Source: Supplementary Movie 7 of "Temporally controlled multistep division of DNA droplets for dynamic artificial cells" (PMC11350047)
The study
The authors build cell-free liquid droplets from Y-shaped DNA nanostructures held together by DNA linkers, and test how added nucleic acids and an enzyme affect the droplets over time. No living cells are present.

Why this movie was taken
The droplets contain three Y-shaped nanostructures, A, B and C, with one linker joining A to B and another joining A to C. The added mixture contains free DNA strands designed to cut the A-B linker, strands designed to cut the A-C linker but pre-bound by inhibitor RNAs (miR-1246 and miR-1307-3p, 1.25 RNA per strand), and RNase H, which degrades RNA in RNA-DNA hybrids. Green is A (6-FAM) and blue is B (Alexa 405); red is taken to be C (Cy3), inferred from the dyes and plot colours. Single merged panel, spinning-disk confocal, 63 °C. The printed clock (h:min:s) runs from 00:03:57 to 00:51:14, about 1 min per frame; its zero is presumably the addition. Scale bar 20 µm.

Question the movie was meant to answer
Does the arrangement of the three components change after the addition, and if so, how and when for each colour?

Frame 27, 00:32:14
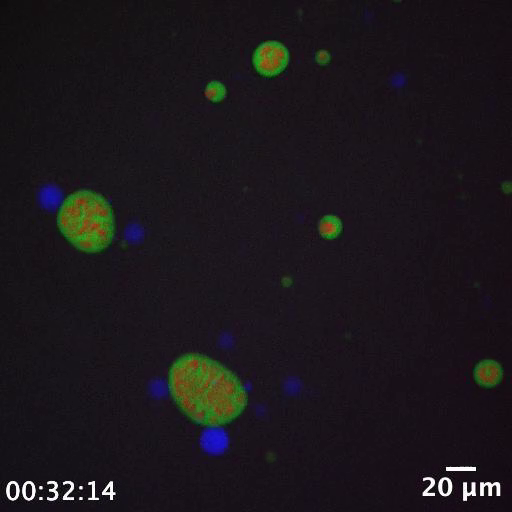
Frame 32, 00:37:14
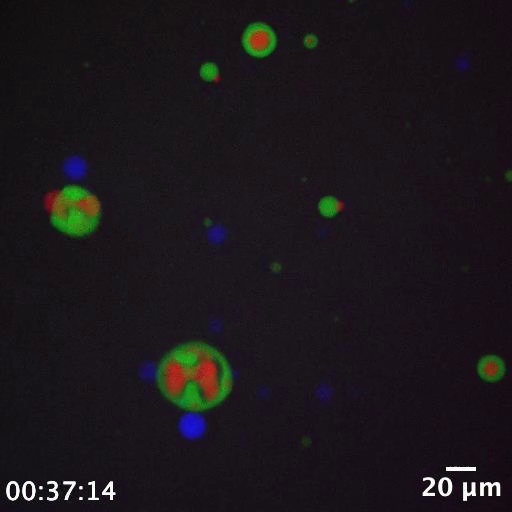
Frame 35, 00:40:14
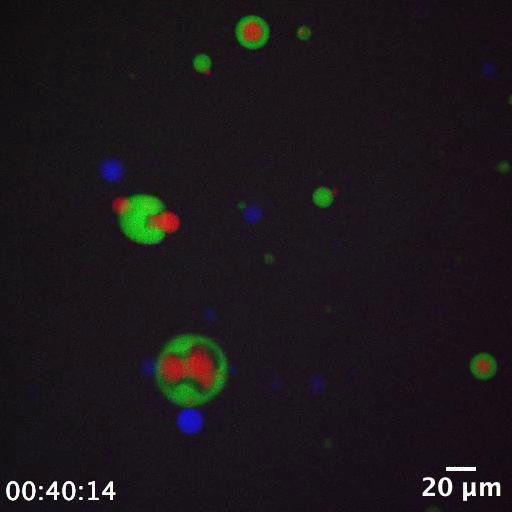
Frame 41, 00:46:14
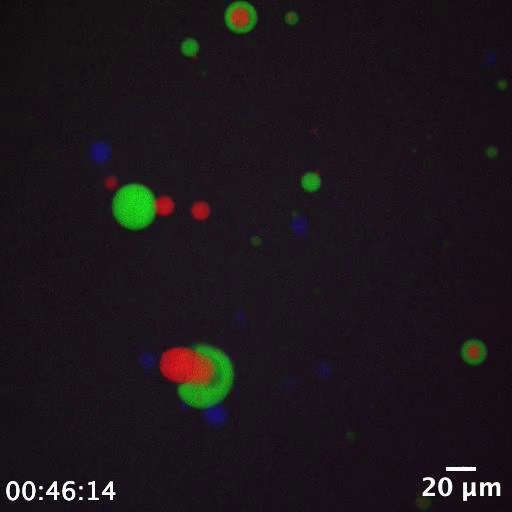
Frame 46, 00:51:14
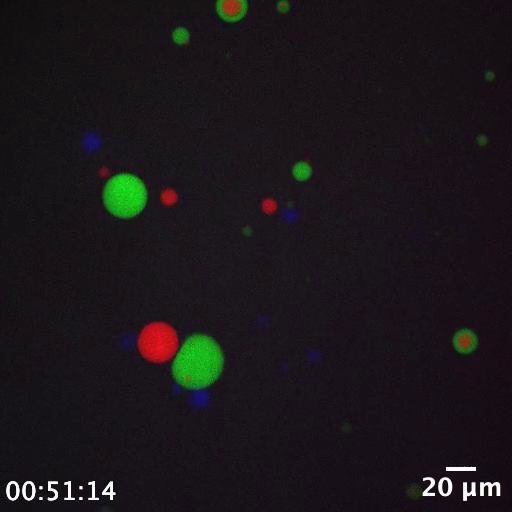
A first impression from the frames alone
A solution-like cavity opens between C and its A shell, then collapses suddenly with a jump of the body and release of C. Seen: from about 36-37 min a dark space with little A, B or C signal opens around the C pools while the A shell stays closed. The body stays about 52 µm wide until 42:14. Between 42:14 and 44:14 it jumps, the dark space vanishes, the outline falls to about 45 µm, and C slides out through the thin side. The B bead beneath moves sideways with the body and dims in the same frame, so the event has a mechanical and probably out-of-plane component. Established: the earlier notes cite vacuole swelling and popping in other DNA droplets (PMC10275875). Inference: cutting may produce fragments that raise osmotic pressure inside the A shell. Here the cavity forms along the A-C interface, so failing adhesion and osmotic filling may act together, and rupture rather than C touching the edge may trigger release. The rupture itself is not visible.

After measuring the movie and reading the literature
Dark gap grows, then collapses, before core escapes
In one large two-part DNA droplet a dark, apparently watery gap opened around the inner part, the droplet's outline widened slightly, then it jumped and shrank within two minutes, and the inner part slid out of the opposite side.

The mechanism cannot be tested here: it needs a z-stack, a solution tracer and an osmotic test, and the movie is one plane at about one frame per minute. What follows is one event, in 1 of 6 A-C bodies followed in this movie and 0 of 5 other movies opened.

When two DNA liquids lose the linkers that hold them together they separate, and the inner one must get out of the outer one. In the largest body, from about 37 min, a dark gap grows between the red C pools and the green A shell. It falls to about a tenth of the bright-phase signal and reaches several hundred pixels by 42:14, inside an A ring closed in the imaged plane. The outline widens by 8% from its low point, at every threshold tried, while neighbouring drops shrink. It ends only 3% above an earlier maximum, and A and C signal in the plane fall meanwhile, so fluid uptake is suggested, not shown.

The end is abrupt. Between 42:14 and 43:14 the body jumps about 14 µm, carrying the B bead beneath it, which dims, while a second B bead on the left hardly moves. Stage motion and global refocus are therefore excluded, but tilting or lifting of the body is likely. The gap persists at 43:14 beside a thin left wall and is gone at 44:14, when area has fallen 25%. C then emerges on the left, opposite to the jump, although it first shifted right.

The nearest paper I opened, PMC10275875, describes vacuoles that swell DNA droplets, pop and push them away. A largely enclosed pocket that drained is my preferred reading, about 55%; osmotic drive about 30%. The jump here is faster than burst averages reported there. The main rival is a gap already open to solution after A-C adhesion fails, as in an open cup in movie S8.

Rupture is not needed for release: 3 of the 4 S7 bodies that released C, and a large S10 body, did so without a comparable gap. Whether it triggered this release is undecided.

Fig. 5e shows this body during release, but the colour-region analysis and the passages read do not describe the gap or collapse. Supplementary Fig. 3 remained unopened because no calls were left, so absence from the paper is not fully established. The result is a single, clearly visible case resembling known vacuole behaviour, at the boundary between two separating DNA phases.

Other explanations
1. Gap open to solution above or below, from lost A-C adhesion, with no pressure. For: gap follows A-C boundaries; S8 large body shows a small dark gap in a visibly open cup; haze and dimming of A are compatible. Against: does not by itself predict widening while neighbours shrink. About 30%.
2. Rotation, lift-off or local focus change as sole cause. For: B bead dims, C in-plane area falls 23%, A and C signals fall beforehand. Against: left bead stable, outline near-round before and after (79x75, 68x65 px), gap precedes the jump. About 12% as sole cause; likely contributor to the jump.
3. (Order of events, compatible with 1 or the best explanation.) C reaching the edge triggers drainage rather than rupture releasing C. For: in S7, 3 of 4 bodies that released C did so without a visible gap, as did a large S10 body. Against: C emerges two frames after the jump. Undecided at 1-min sampling.
4. Display or splice artefact: no near-duplicate frames in S7, background constant. Under 3%.

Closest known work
Nearest, opened: PMC10275875 (main results): single-component DNA nanostar drops cut by a restriction enzyme; vacuoles grow, the drop swells, the vacuole pops, the drop deflates and moves to the opposite side. Same: gap, widening, deflation, jump. Left as new: one example at the boundary between two demixing DNA phases, with linkers opened by strand displacement, followed by exit of the inner phase.
Not opened, search openings only: PMC13680278 (RNA droplets with long-lived vacuoles); PMC12232295 (wetting control of nested coacervates); PMC12594852 (hollow protein-DNA co-condensates).

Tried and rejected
Automatic dark-interior search in six movies: finds S7 frames 33-38; other hits (including 4 in S6, 1 in S8, 6 in S10, 16 in S3) look on overview sheets like early clumps, gaps between touching drops or specks, but were not all checked singly. It missed the small S8 pocket in frames 20-25, so its zeros (S9) do not exclude small gaps.
Volume balance: body as spheroid 231,000-244,000 px³ at frame 37 against 134,000-138,000 for final A plus C as spheres. Rejected as cavity volume: the body was already about 175,000 or more before the gap, and the upper body also loses apparent volume without one.
Upper S7 body: only dim specks near frame 33 (minimum 0.50 of median).
S8 has five duplicated frames and out-of-order clocks; its timing was not used.

